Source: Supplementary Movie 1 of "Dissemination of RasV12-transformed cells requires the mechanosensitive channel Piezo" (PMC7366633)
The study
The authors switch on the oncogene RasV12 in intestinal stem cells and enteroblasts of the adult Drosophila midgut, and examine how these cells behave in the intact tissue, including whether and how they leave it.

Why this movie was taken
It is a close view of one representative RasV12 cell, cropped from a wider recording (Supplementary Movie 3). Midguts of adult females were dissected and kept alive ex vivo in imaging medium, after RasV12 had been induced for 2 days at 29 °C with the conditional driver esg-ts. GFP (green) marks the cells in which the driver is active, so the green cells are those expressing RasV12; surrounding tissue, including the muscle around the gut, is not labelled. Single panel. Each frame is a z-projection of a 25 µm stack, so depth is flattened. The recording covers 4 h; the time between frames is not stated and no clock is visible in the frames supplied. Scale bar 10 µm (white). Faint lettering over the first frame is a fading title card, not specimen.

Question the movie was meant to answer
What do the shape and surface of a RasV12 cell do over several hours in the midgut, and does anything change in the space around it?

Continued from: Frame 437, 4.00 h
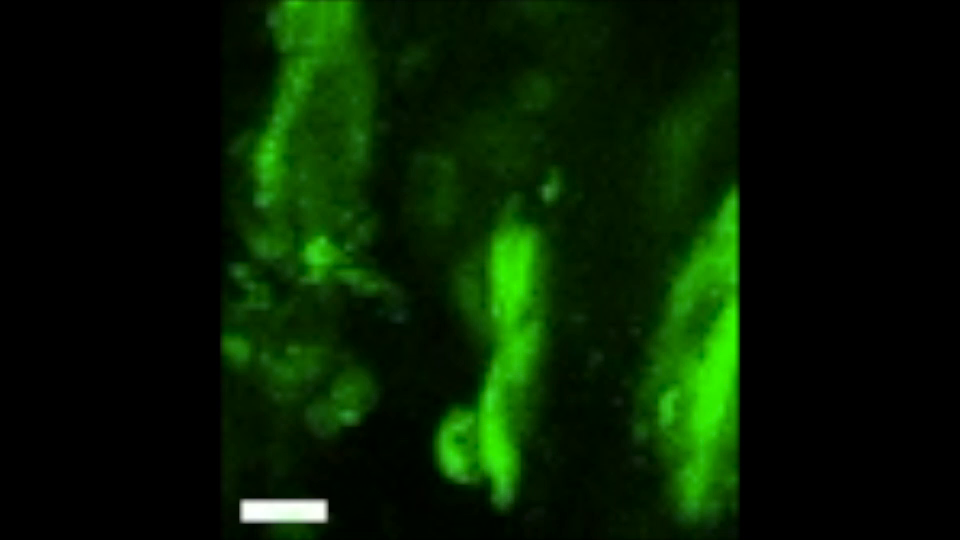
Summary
RasV12 locks Ras in its active state in midgut stem cells and enteroblasts, probably raising actomyosin pressure so that the membrane blebs where it loosens from the cortex. This cell is already elongated at 0.00 h. By 0.19 h its two lobes become one shorter rod and its lower flank begins to bleb; the gut is sliding at the time, so tilt may contribute to the rod's change but not to the local blebs. One bleb stays inflated and reaches about 6 µm by 0.69 h, then merges with smaller ones into a lasting side lobe by 1.11 h. The lobe swells, slims, stretches and notches from about 1.2 to 1.6 h, and blebs repeatedly at its tip from about 1.7 to 2.1 h. A small globule probably separates at 2.27–2.40 h. The lobe's bright head disappears by 2.85 h, more likely drawn back against the body than shed, and a head is present again by 3.16 h. Between about 3.2 and 3.3 h a GFP-rich fragment about 5 µm wide separates, and it lies roughly 19 µm from the lobe by 3.42 h. It moves on in fits and starts to about 28 µm and keeps changing shape until 4.00 h, while the parent retains its GFP-rich body and a quiet, ring-shaped lobe. The body's drift is largely shared with neighbouring tissue.

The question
The movie answers the first part clearly for this one cell: its surface blebs repeatedly on one flank, and the blebs become a remodelling lobe (0.19, 0.69, 1.11 and 2.06 h), while the main body stays elongated and intact. It answers the second part only partly. GFP-positive material appears in the space beside the cell, with probable release of a small globule at 2.27–2.40 h and better-supported release of a large fragment at 3.2–3.3 h. Flattened depth can hide tethers, and also whether the fragment lies within the gut wall or outside it; this cell sits at the inner bend of the gut, where dim globules accumulate in the wider recording. The cell does not leave its place among its neighbours. In the paper's control recording without RasV12, labelled cells are also often elongated but mostly smooth-edged, and no lobe or shed fragment of this size stood out. That recording is less magnified and its display hides dim signal, so the contrast is suggestive; and with no actomyosin label the movie cannot attribute the behaviour to contractility.

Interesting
The first bleb persists and fuses with its neighbours, whereas classical blebs retract within 1–2 min (PMC4632591). It may have slow cortex rebuilding or sustained internal pressure. The later dim swellings at the lobe's tip behave more classically, most lasting only one recorded volume of about three minutes. The persistence is well supported at that sampling, its cause a guess. Imaging F-actin, myosin and a membrane marker together every few seconds, with and without Rho kinase inhibition, would test it, alongside control cells without RasV12.

The released fragment keeps changing shape and ends beside the upper neighbour. Vesicles that go on blebbing after detachment have since been described in other cells as blebbisomes, though those average about 10 µm (PMC12540046). This fragment could likewise carry a working cortex and deliver cytoplasm or signals to that cell. I am fairly confident of the shape changes but not of autonomy or uptake; its back-and-forth movement could be jostling. Photoconverting the parent cell before release, labelling neighbours separately and imaging faster in depth would follow its fate.

After the lobe loses its head, it becomes a ring with a GFP-poor centre that persists to 4.00 h. Late on, its bright part is a C open toward the body, which favours a curled lobe, but a vacuole or fluid-filled compartment remains possible. Membrane and endolysosomal markers, or correlative electron microscopy, would distinguish these.

